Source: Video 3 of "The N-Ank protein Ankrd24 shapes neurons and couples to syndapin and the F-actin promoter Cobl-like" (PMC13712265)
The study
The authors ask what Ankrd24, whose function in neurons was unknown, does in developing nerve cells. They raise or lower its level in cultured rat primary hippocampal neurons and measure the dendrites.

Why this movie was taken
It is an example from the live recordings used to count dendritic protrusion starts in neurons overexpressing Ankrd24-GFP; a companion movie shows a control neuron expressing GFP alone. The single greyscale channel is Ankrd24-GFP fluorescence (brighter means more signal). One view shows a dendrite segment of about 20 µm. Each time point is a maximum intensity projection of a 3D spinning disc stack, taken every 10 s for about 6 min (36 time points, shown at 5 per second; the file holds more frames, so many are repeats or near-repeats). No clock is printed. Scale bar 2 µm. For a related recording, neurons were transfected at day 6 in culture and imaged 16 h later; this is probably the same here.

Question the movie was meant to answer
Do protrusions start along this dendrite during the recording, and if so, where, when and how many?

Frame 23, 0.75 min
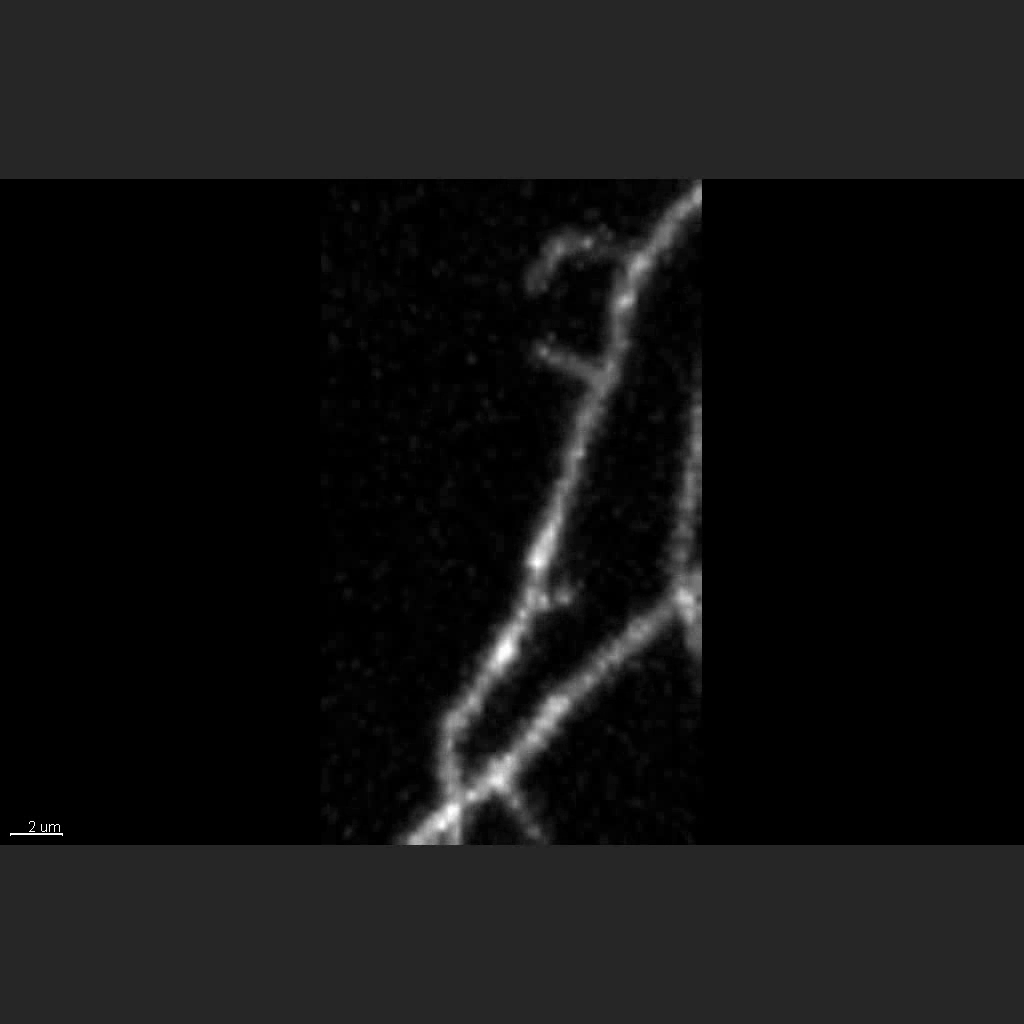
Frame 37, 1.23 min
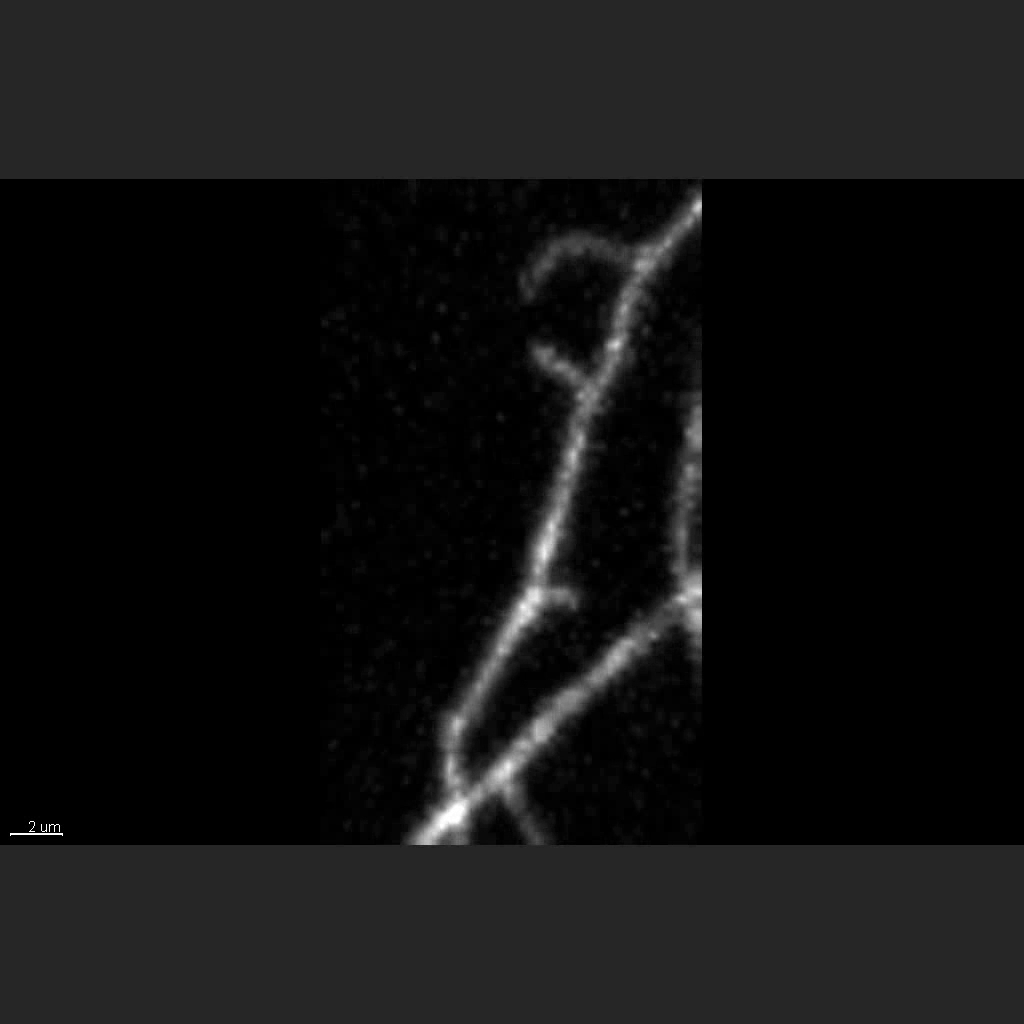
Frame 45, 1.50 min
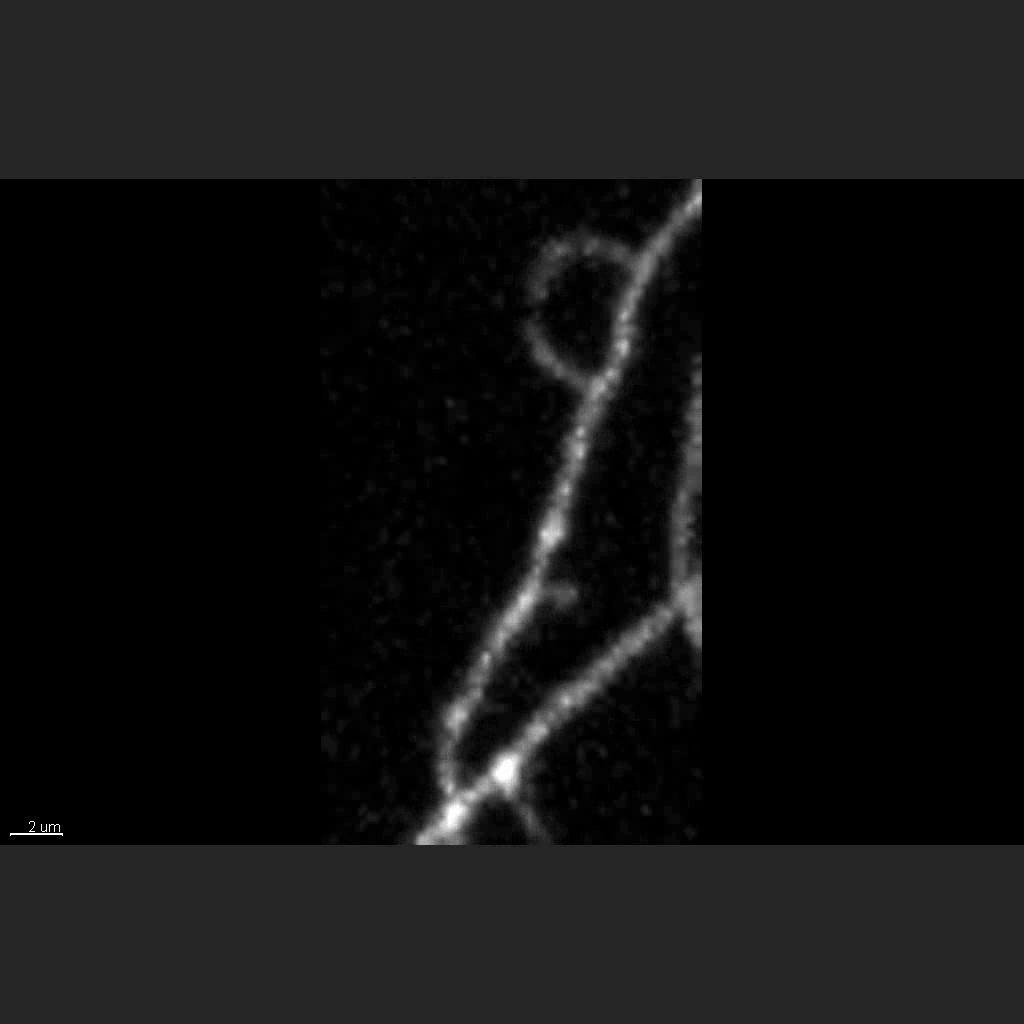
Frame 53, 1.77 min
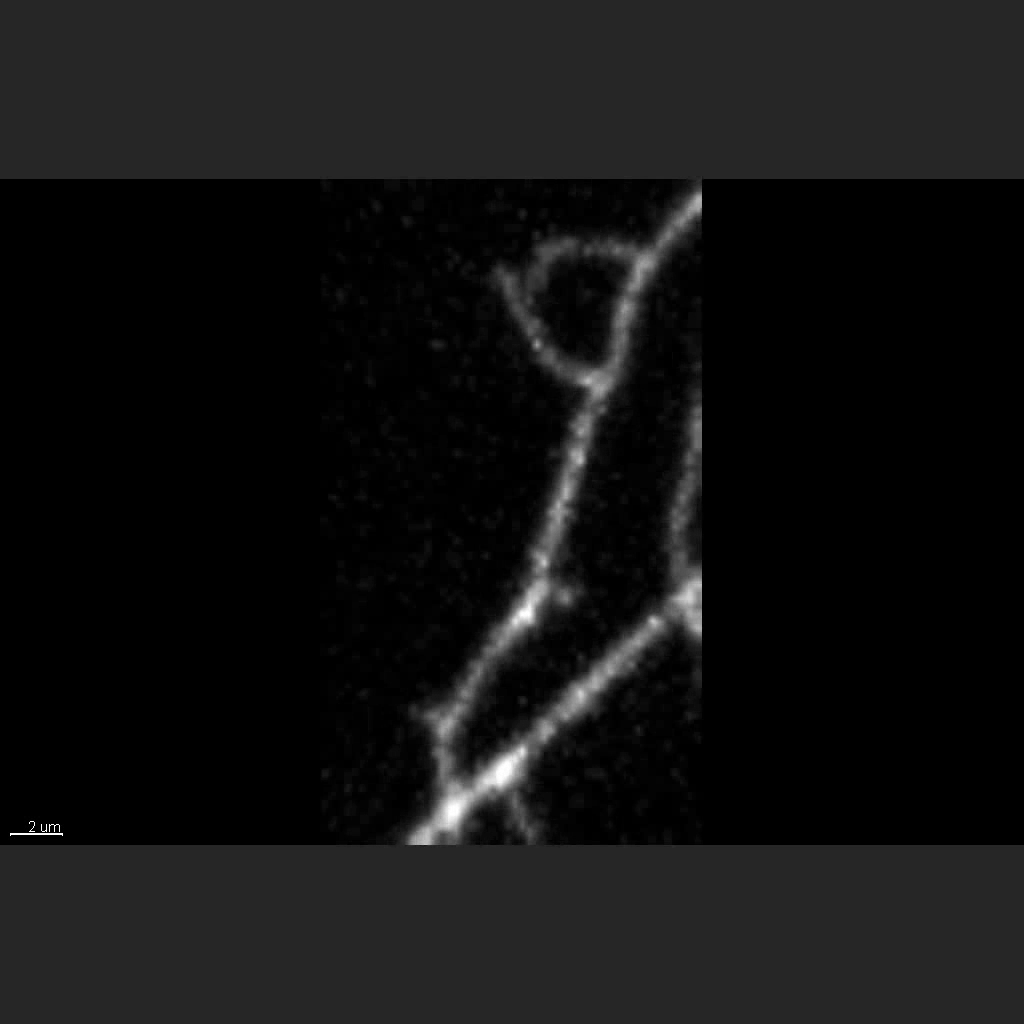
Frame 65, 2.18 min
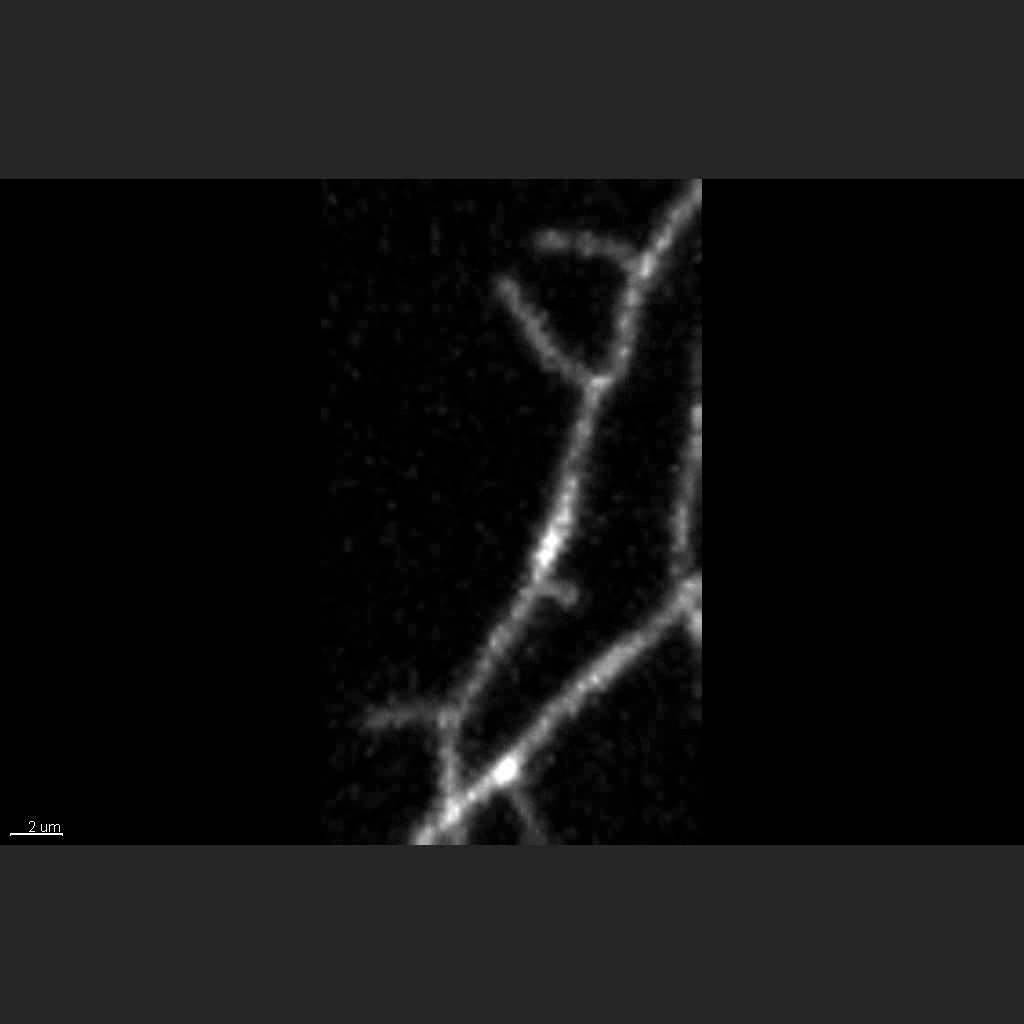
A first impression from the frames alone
Ankrd24-GFP rises locally before all three starts, then fades during outgrowth. Seen: signal at each site reaches about 1.7-1.8 times the neighbouring shaft just before the nub is distinct (about 0.61, 1.57 and 4.19 min), then falls at least at the first and third sites. Most other bright patches produce nothing, so enrichment is not sufficient. Inference: Ankrd24 could be a transient initiation-site component, like known actin-nucleation factors. An early outward bulge adding volume under the projection could give the same rise.

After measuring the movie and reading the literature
Ankrd24 brightens before two of three protrusion starts
In one neuron, a bright Ankrd24-GFP patch sat in the dendrite before two of three new protrusions and came only together with the third; most bright patches led to nothing, and the paper already reports Ankrd24 appearing before a protrusion.

The test that would settle the meaning, a ratio to a free red protein over many starts, cannot be run on this one-colour movie with three starts. What follows is from one dendrite of one neuron.

Growing neurons send out thin side protrusions. The first reader saw Ankrd24-GFP brighten before all three starts here and then fade. I find a lead at 2 of 3 and fading at 2 of 3, and not the same two.

Sites 2 and 3 reach 1.85 and 1.92 times their neighbouring shaft beforehand, which 2.1% and 0.5% of protrusion-free windows match, with no visible widening. Site 1 reaches only 1.40 beforehand, matched by 38% of windows; its 1.82 peak comes when the protrusion is already faintly visible. Site 3 stays bright to the end. Bright patches are common: of 18 segments that last at least two images, 3, from two patches, come before a start. The GFP-alone movie shows a chance-level rise at its single start, but it gives only 3-4 images beforehand and is another dendrite.

One thing was missed. The site 3 patch came from the base of protrusion 2 after it collapsed, moved 2.2 um, and stopped where protrusion 3 came out on the other side. Among 222 other tracks one went as far and as straight, none as bright. No side stub is seen while it moves, though a very short one could hide. This is one event, picked after looking, with a one-image dip in the track. The other retraction also left a patch, with no new start.

Seen, then: brightness. Not tested: whether it is protein or volume, and whether it causes anything. Patches refill the shaft in 2 of 2 retractions, as volume would.

The core result is in the paper. The Fig. 4L legend marks Ankrd24-GFP before protrusion emergence, and Fig. 10 calls it transient. A reviewer raised the volume objection and the wording was softened. I could not open the figure images; the source data for Figs 4 and 10 that I opened are blots. The nearest paper, from the same line of work, measured 75-100% rises for partner proteins with mCherry flat. Fly actin blobs show the moving version.

The file holds 89 different images, not the stated 36, so times in minutes are uncertain: the patch moves 1.2 um/min at 10 s per image or 2.9 at 4 s.

Verdict: partly right, already reported, cause undecided.

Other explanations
1. Volume or an early bulge under the projection (about 35%). For: site 1 peaks with the side signal and is 18% wider; 2 of 2 retractions refill the shaft with a patch; near the resolution limit, extra thickness in z brightens without widening the image. Against: width flat at sites 2 and 3 before onset; published mCherry flat at starts. Reviewer 3 asked for the RFP ratio; the authors softened the wording instead.

2. Chance overlap with frequent patches (about 15%). For: 15 of 18 lasting segments precede no start; 7.8% of windows reach 1.7; site 1 at 38%. Against: sites 2 and 3 at 0.021 and 0.005.

3. For site 3 only: the stub of protrusion 2 slid along and regrew (about 25% for that event). For: the unbroken track; the legend counts two starts where I see three, though the authors give no reason. Against: while the patch moves (46-61) the near-side signal stays within the null range (left at most 25 against a 99th percentile of 24; right at most 31 against 35). A stub shorter than about 0.6 um, or pointing along z, would be missed.

4. Cargo such as a mitochondrion: untestable here; mitochondria at branch sites are reported (PMC11893792, abstract only).

5. Artefact: unlikely. Frames are duplicated, not blended; saturation below 0.1% of pixels; local ratios cancel bleaching.

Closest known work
PMC13712265 (source, opened): same protein, same claim in words. Left over: the ratio per start, the failure at site 1 and in fading at site 3, the patch census, and one moving patch.

PMC8282341 (Izadi 2021, opened): nearest measurement, rat hippocampal neurons. Syndapin I, Cobl-like, Cobl and CaM 75-100% above neighbouring shaft, on average 40-25 s before protrusion; syndapin I and Cobl-like then fade at the base; mCherry flat; repeated attempts at one site. Differs in protein.

PMC6168249 (Nithianandam and Chien 2018, opened): fly actin blobs move about 1.4 um/min, stall at future branch sites (average 114 s); blobs from neighbouring retracting dendrites contributed to new branches; 24% of stalled blobs gave a branch. Same pattern as the moving patch; differs in marker, animal and scale.

PMC4559358 (Cobl) and PMC12516318 (Spire burst before outgrowth): abstracts only. PMC8859912 (ANKRD24 in hair cells): abstract only.

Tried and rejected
Rejected: the lead at site 1; fading at site 3; frame interpolation and saturation as causes; visible widening at sites 2 and 3 (z thickness stays open). My earlier wording that Ankrd24 patches are generally mobile is dropped: only 1 of 222 other tracks moved as far and as straight. First trace ran onto the thick neighbouring dendrite and was redone. Fixed-position ratios at site 3 missed the patch before it arrived; following it replaced them. At index 52 the followed patch dips to 0.98 while a one-image spike appears at y~688, near the future site; it is back at 1.73 in the next image, so I call it continuous, but this is the weak point of the track. The GFP control's apparent rise just before its start is at chance level. Scale: about 52 px per 2 um in Video 3.

